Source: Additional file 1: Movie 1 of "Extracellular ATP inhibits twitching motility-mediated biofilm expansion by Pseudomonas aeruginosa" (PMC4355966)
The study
The authors add extracellular ATP to the medium of the bacterium Pseudomonas aeruginosa and test whether it has any effect on twitching motility, a surface movement powered by extension and retraction of type IV pili, and on the spread of biofilms across surfaces.

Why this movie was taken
It gives a high-resolution view of cells in interstitial biofilms, which grow between a glass coverslip and a microscope slide coated with gellan-gum-solidified nutrient medium. The strain is wild-type PAK, at 37°C. Phase-contrast time-lapse, no fluorescent marker; the bacteria are the dark rods. Four panels, labelled by ATP concentration in the medium: 0 mM (top left), 2.5 mM (top right), 5 mM (bottom left), 7.5 mM (bottom right). 90 frames; frame interval not stated. The caption mentions a min:s clock at top right, but none is visible in the first and last frames supplied. Scale bar 10 µm according to the caption (bottom right).

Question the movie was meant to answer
How are the cells arranged and how do they move at each ATP concentration, and does this differ between the panels?

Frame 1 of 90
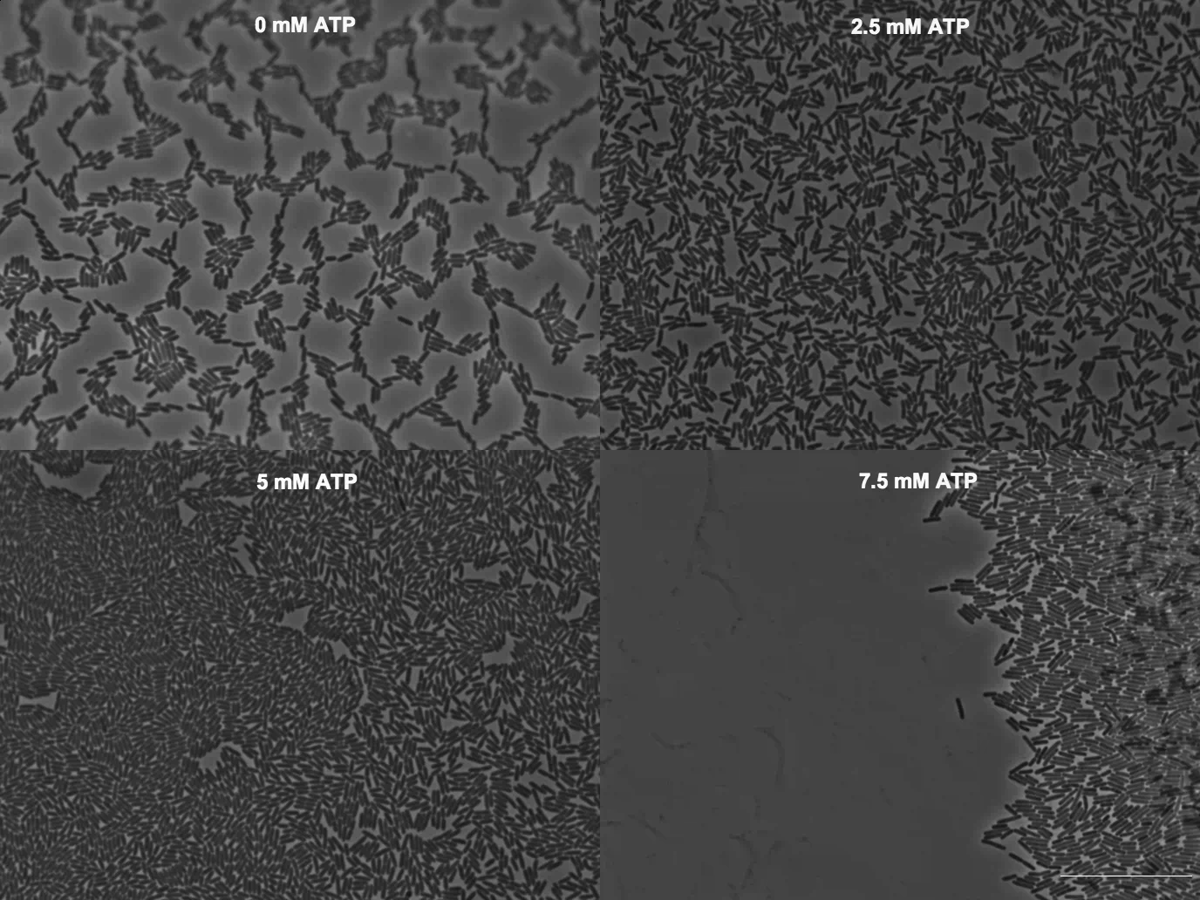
Pseudomonas aeruginosa is spreading here as thin biofilms squeezed between glass and gellan-gum medium. Each rod can twitch: type IV pili extend from a pole, attach and retract, dragging the cell forward. From other work, the motor ATPases PilB (extension) and PilT (retraction) use ATP inside the cell. ATP added outside is unlikely to fuel them directly, since it crosses membranes poorly; it could instead act as a signal, a phosphate source or a chelator of divalent cations. The experiment asks whether it changes how cells move and organise.

The populations already differ. Without ATP, cells form a branching lattice of narrow chains and small side-by-side packs around open ground. In other interstitial biofilms such a lattice forms behind leading rafts, and its cells follow furrows they have pressed into the gel [PMC5253354]. At 2.5 mM, cells are spread more evenly, in many orientations, with little continuous trail structure. The 5 mM sheet is graded: tightly packed on one side, looser on the other, with a few larger gaps. At 7.5 mM a compact mass meets bare surface at a ragged edge, with only a few cells projecting or detached; dark patches farther back are probably stacked cells.

Only the 7.5 mM panel shows a clear front, so position within the colony could contribute to these differences. One frame cannot show motility.

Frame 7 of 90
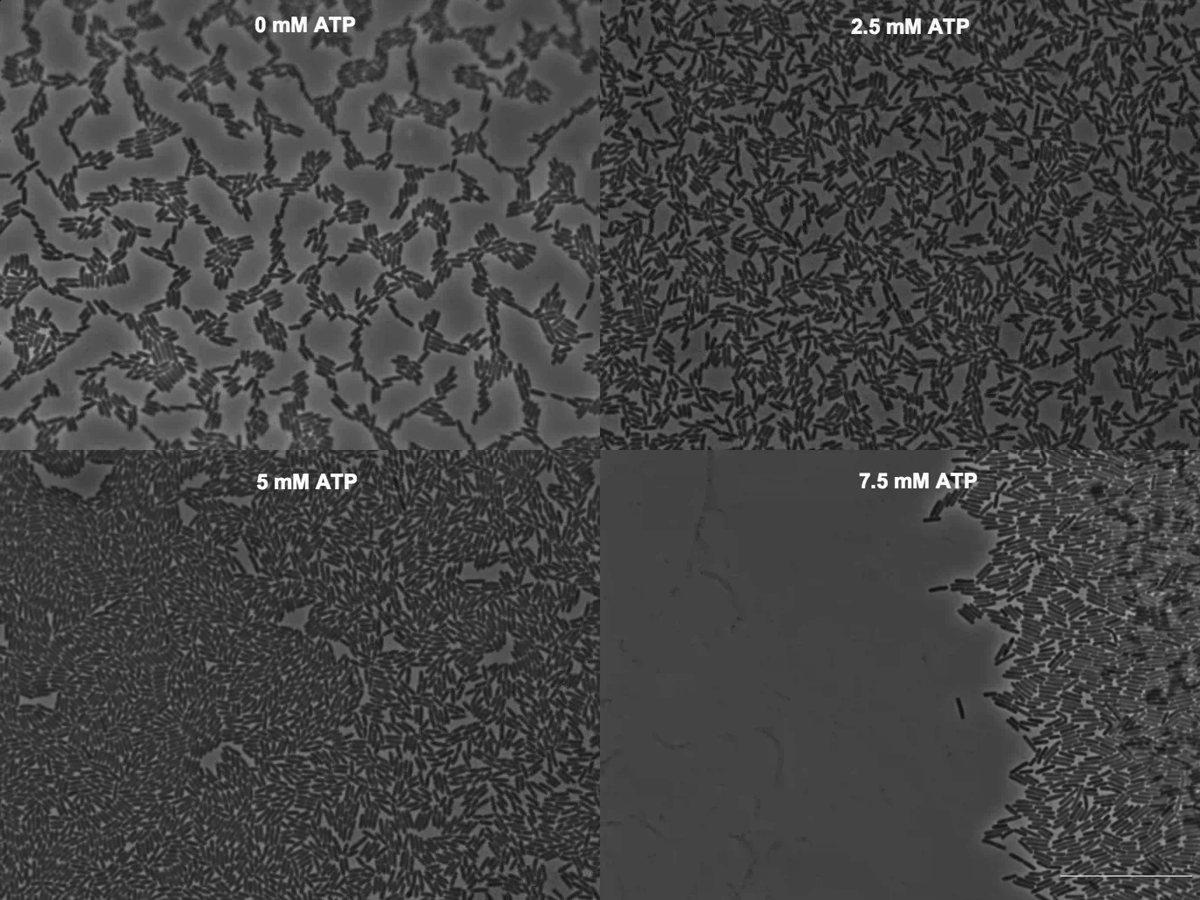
Cells at 2.5 mM and in the looser half of the 5 mM sheet are the mobile ones. At 2.5 mM, rods change position and heading so much that open pockets fill and others appear within a few frames. The looser 5 mM rods do the same, turning and swapping neighbours almost as quickly. In any single step most rods rest while a minority jump, as expected if each cell's pili pull intermittently and independently against the surface and its neighbours. Passive jostling is not excluded, because there is no pilus-deficient control here.

Without ATP, the lattice persists: most chains and packs keep their shape, and only some cells shift along or beside them. In the tightly packed half of the 5 mM sheet, rods barely move. At 7.5 mM, the ragged front, its projecting cells and the isolated rod ahead of it all stay put.

Mobility therefore differs as sharply within the 5 mM field as between doses. Crowding could hold its dense half, but it cannot explain the stationary rod on open ground at 7.5 mM. That cell may lack working pili or be stuck to the surface, and one cell is weak evidence.

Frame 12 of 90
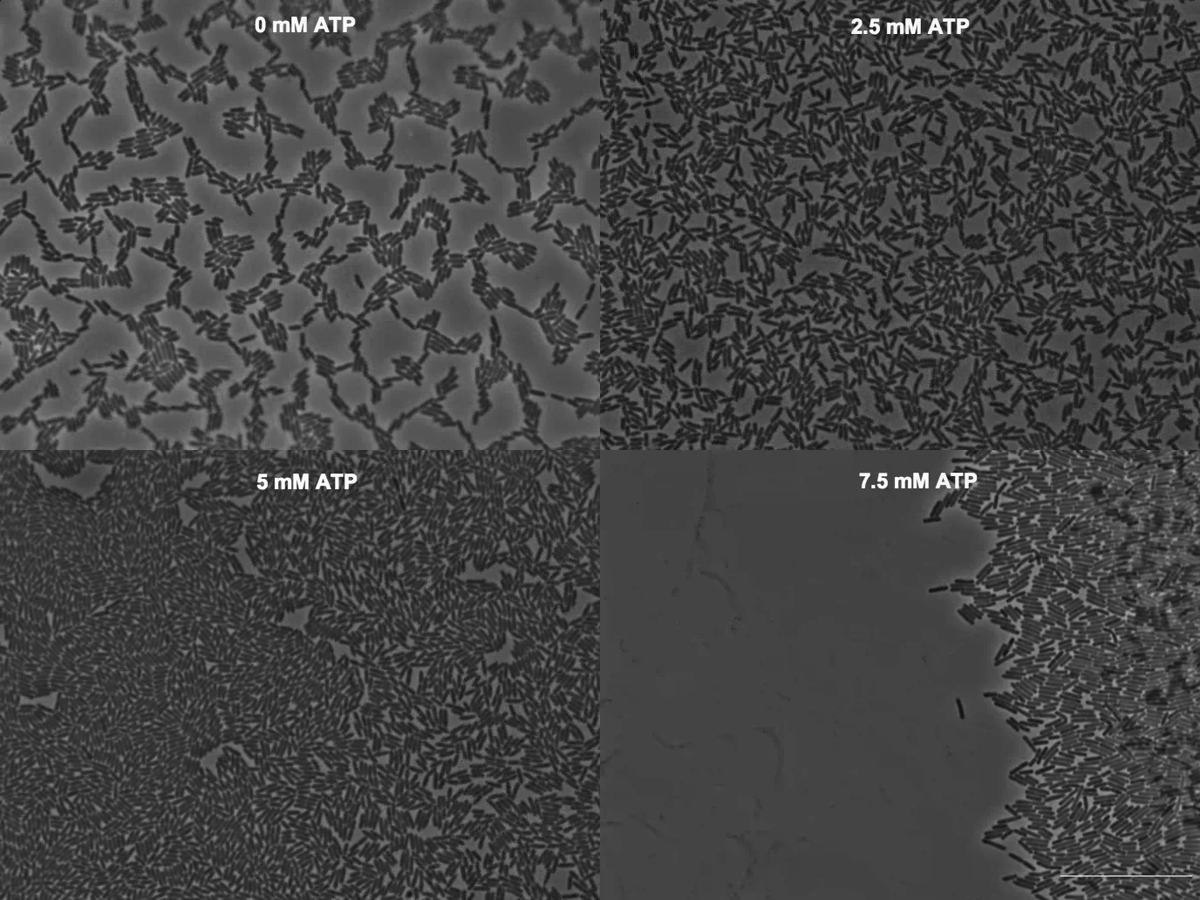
The 2.5 mM cells keep rearranging, and this is movement rather than growth, because their pockets open and close from one frame to the next with no rise in the area they cover. Neighbours often lie side by side in small rafts, but these soon regroup. Short-lived contacts like this would be expected if pilus pulling repeatedly overcomes cell-to-cell adhesion. The 7.5 mM front gains no ground and its lone rod neither moves nor lengthens, so either little time has passed compared with a division cycle or that cell is not growing.

Without ATP, cells are more mobile than the persistent lattice suggests: some links have been remodelled, and a single rod now sits alone in a clearing that was empty before. Trails therefore favour contact with neighbours but do not strictly confine cells.

At 5 mM, rods in the looser half keep trading neighbours and opening small pockets, while the packed half stays nearly still. The larger gaps persist even in the looser half, lined by parallel rods that leave the free space empty. Those lining cells may adhere more firmly than the cells mixing just behind them, or the ground in the gap may suit them poorly; neither is measured here.

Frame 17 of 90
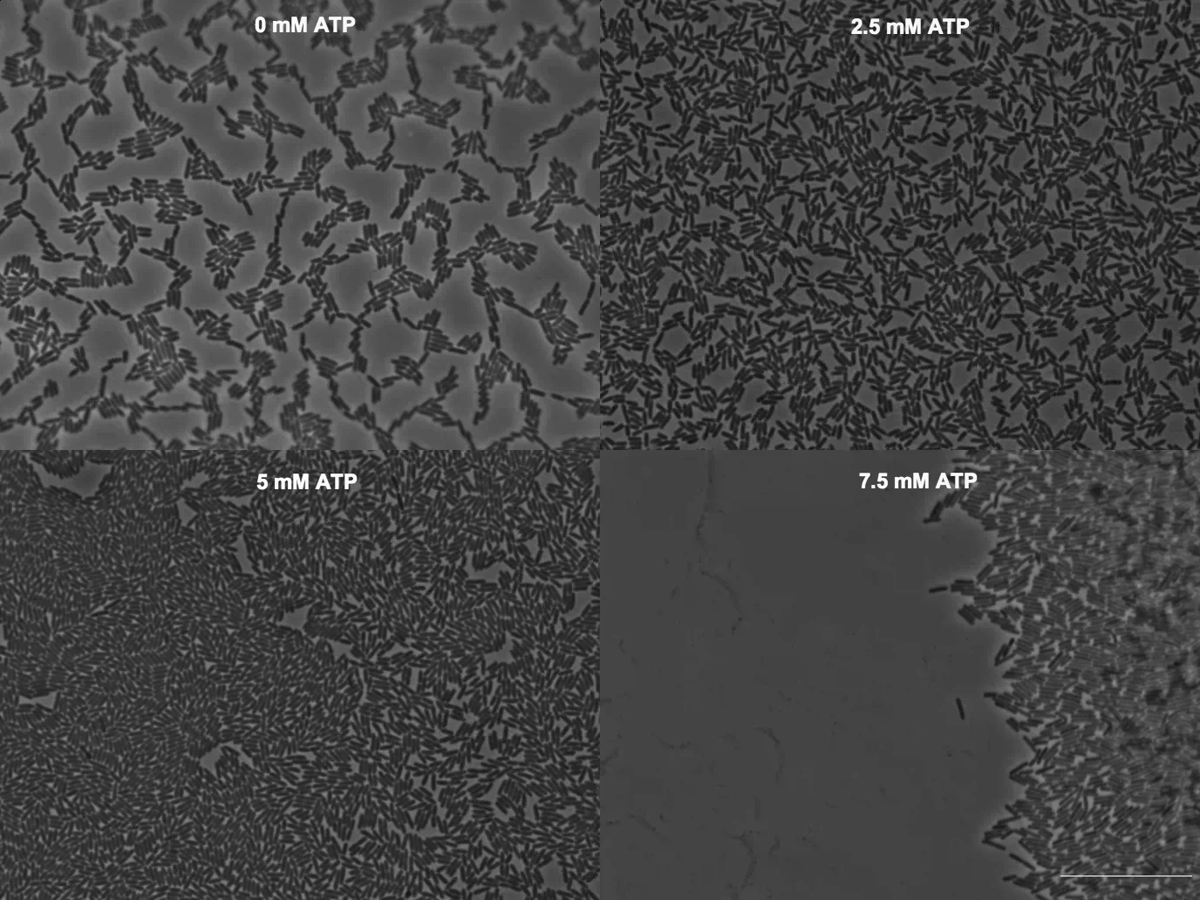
Without ATP, cells keep exchanging between chains and packs while the lattice as a whole survives. The rod that sat alone in its clearing is gone, most likely back among its neighbours, and nearby links have been redrawn, including a longer single-file chain. Brief departure followed by renewed contact fits twitching cells that stay together through adhesion or pilus attachment to one another. Trail material or furrows in the gel could also guide them, but neither can be identified here.

At 2.5 mM, rods again change neighbours almost everywhere, opening and closing pockets without an obvious change in cell density. This is mixing within the population, and it shows no net spread in one direction.

The looser half of the 5 mM sheet mixes in the same way: small pockets there have opened and closed among turning rods. The parallel rods lining its larger gaps still leave them unfilled, and the packed half hardly shifts. At 7.5 mM the front and its lone rod remain fixed; the blurring behind the edge is a focus change, so it is not evidence that those cells moved or restacked.

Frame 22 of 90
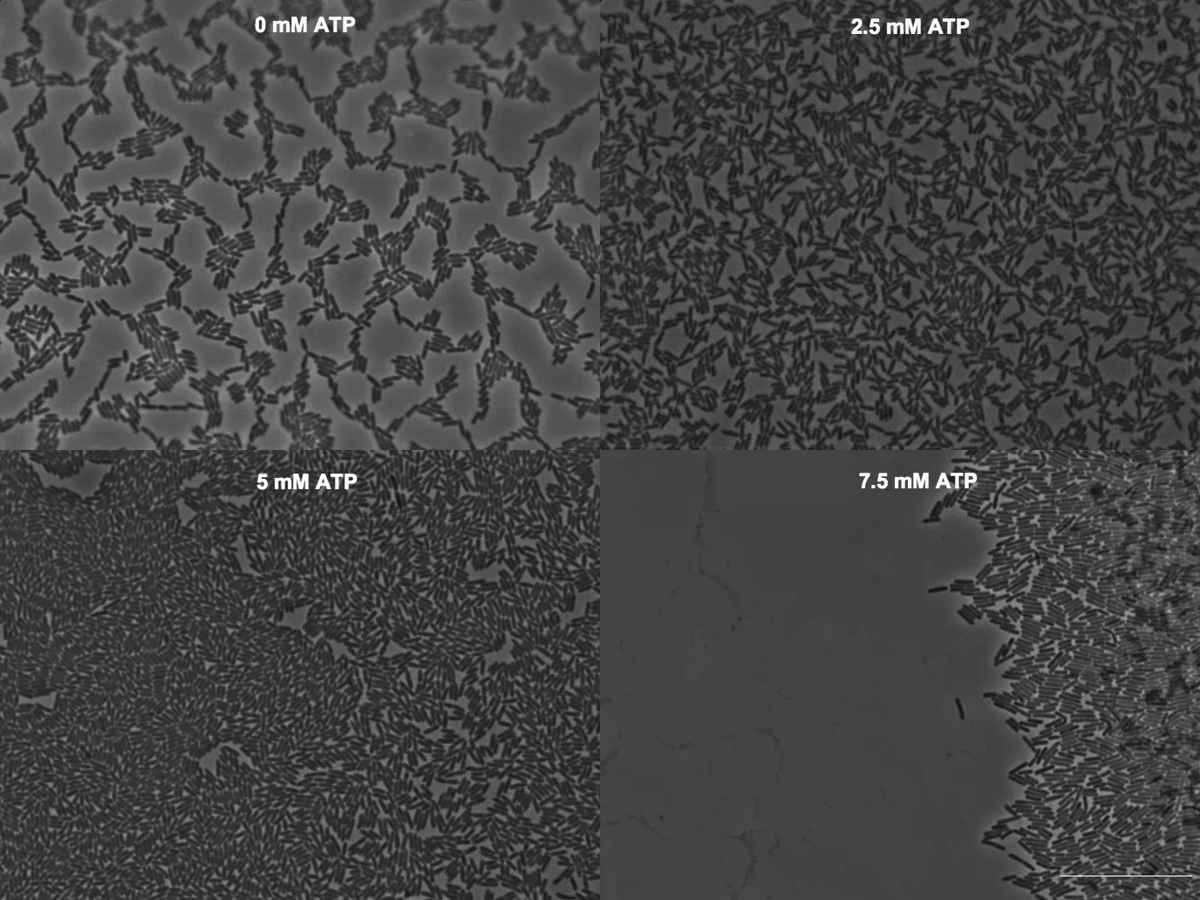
Without ATP, the lattice can shed a small group as well as single cells. A few side-by-side rods that were joined to a broader pack now sit on their own in a clearing, while the chain beside them has been redrawn. The link could have broken because these cells pulled away or because their neighbours withdrew. Either way, the rods stayed together, so side-to-side adhesion probably held them while contacts with the rest of the pack gave way. Most other packs keep their place.

At 2.5 mM, the cells still trade neighbours everywhere, and the rafts and pockets last only briefly. This continued mixing shows no common heading. In the looser half of the 5 mM sheet, rods have likewise drawn apart to open new pockets, although the larger gaps keep their places.

At 7.5 mM, focus has returned and the cells behind the front can be seen as closely packed, often parallel rods. The dark patches among them keep their positions, supporting the earlier reading that the blur was optical. The front and its lone rod remain fixed.

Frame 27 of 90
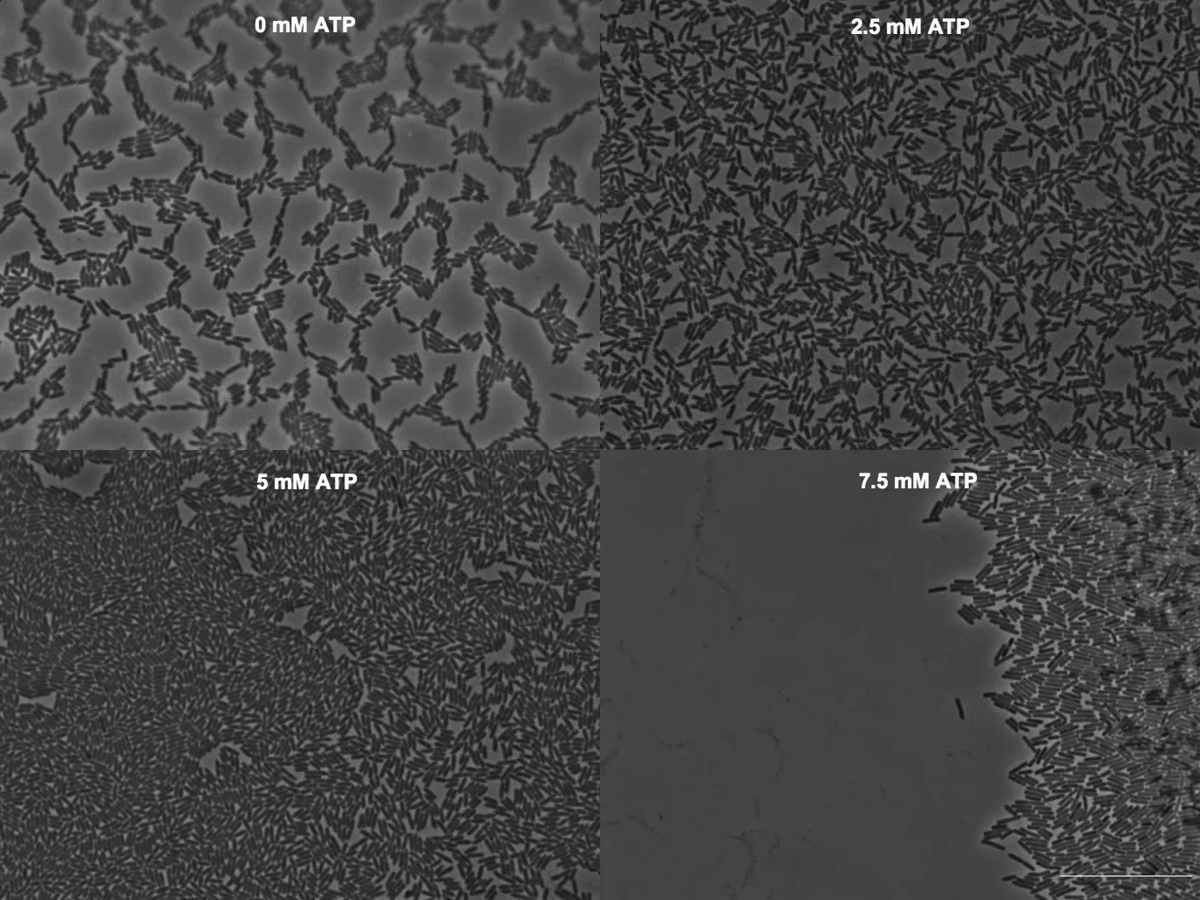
At 2.5 mM, the cells still mix everywhere. One crowded patch keeps its place and some pockets last several frames, but the rods within the patch change about as fast as those around it, so it is a standing arrangement with exchanging members rather than a block of stuck cells. The amount of open ground stays the same, and small side-by-side rafts form and part between the pockets. I would guess this reflects pilus traction competing with adhesion.

Without ATP, the small group that had separated remains alone in its clearing, so rejoining is not immediate. Elsewhere, a few links have opened, leaving chain segments and packs more isolated, while the lattice as a whole persists.

At 5 mM, rods in the looser half have moved into much of a pocket that was open a few frames ago, while other pockets appear. These cells enter free ground readily; only the larger gaps, lined by parallel rods, and the packed half hold. The 7.5 mM front and its lone rod are unchanged.

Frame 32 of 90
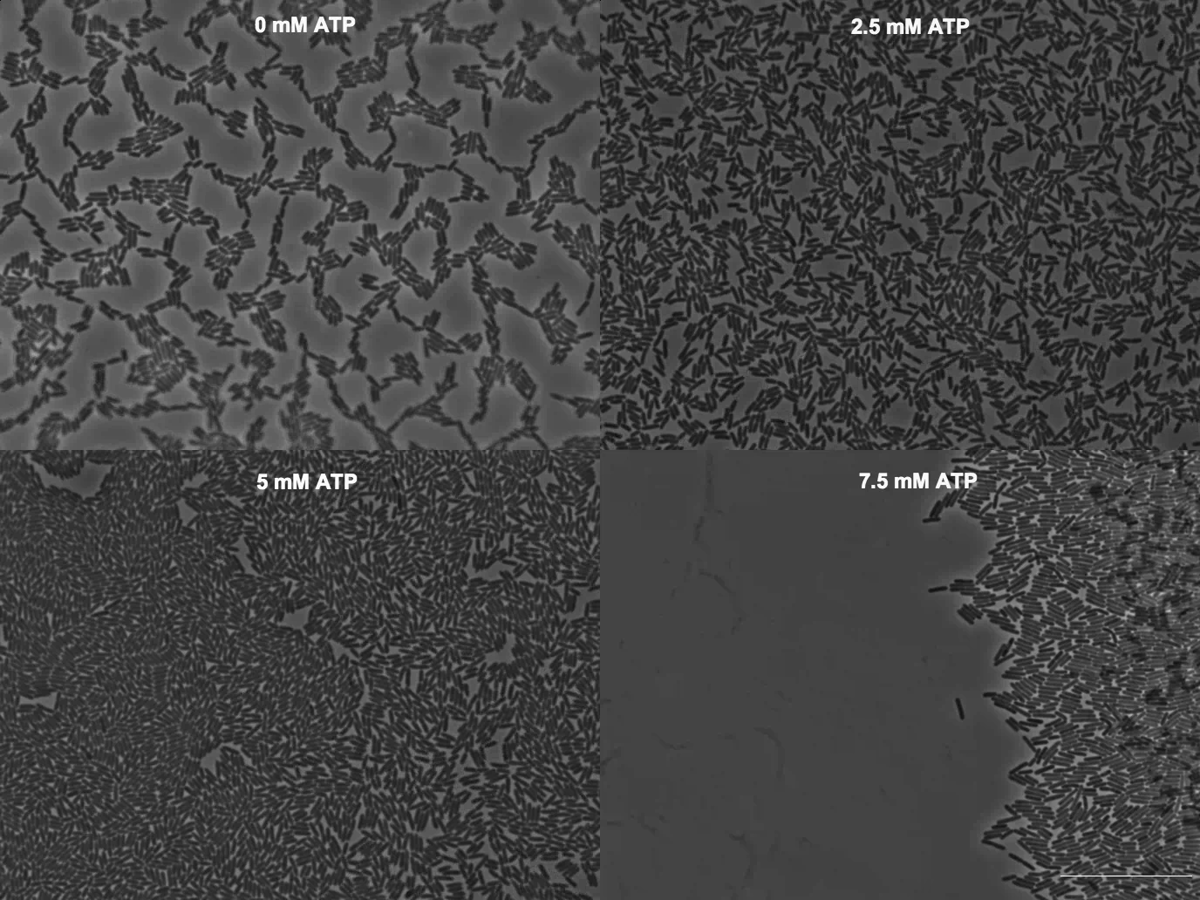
Without ATP, separated cells can reconnect as well as break away. The small group that sat alone in its clearing now appears joined to the pack beside it by a short run of rods, and another isolated cluster has gained a single-file link to its neighbours. Elsewhere, a chain has thinned or opened, so links form and break while most packs stay in place. Pili attaching to neighbouring cells could draw them back together, though rods moving through the clearing and meeting by chance would also fit.

At 2.5 mM, mixing continues with no shared heading. Some open pockets last several frames while others close, and many rods still lie in small side-by-side rafts, in keeping with neighbour contacts that hold briefly before cells pull apart.

At 5 mM, rods in the looser half again open new pockets and close others, mixing much like the 2.5 mM cells, while the larger gaps remain and the packed half is nearly still. The 7.5 mM front and its lone rod have not moved.

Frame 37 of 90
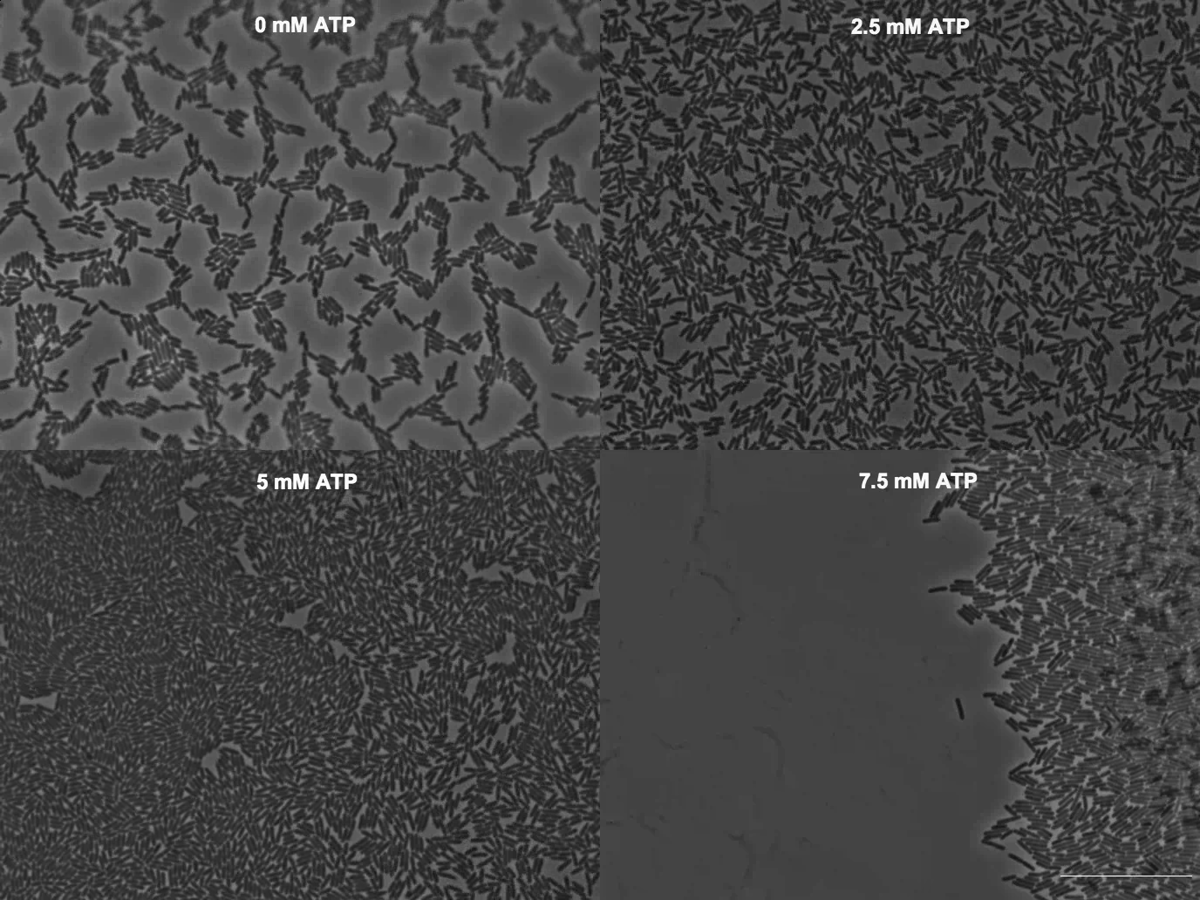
Without ATP, twitching is uneven across the lattice. Cells on one side redraw their contacts: a side link between two packs has opened while a short chain now extends from one of them into the clearing, and a nearby run of rods has broken into separate cells. On the other side, many packs and chains keep almost the same shape. A pack that looked bright and lumpy now shows as parallel rods because focus has improved, so it gives no evidence of stacking. Cells within packs probably resist pilus pulling through their many side contacts, whereas end-to-end links give way more easily.

At 2.5 mM, mixing continues around and within a crowded patch that holds its place, and a compact raft gathers in an open pocket and lasts several frames, supporting temporary cohesion among mobile cells.

At 5 mM, rods in the looser half still change neighbours and reshape their small pockets, while the larger gaps hold. The front and lone rod at 7.5 mM do not move.

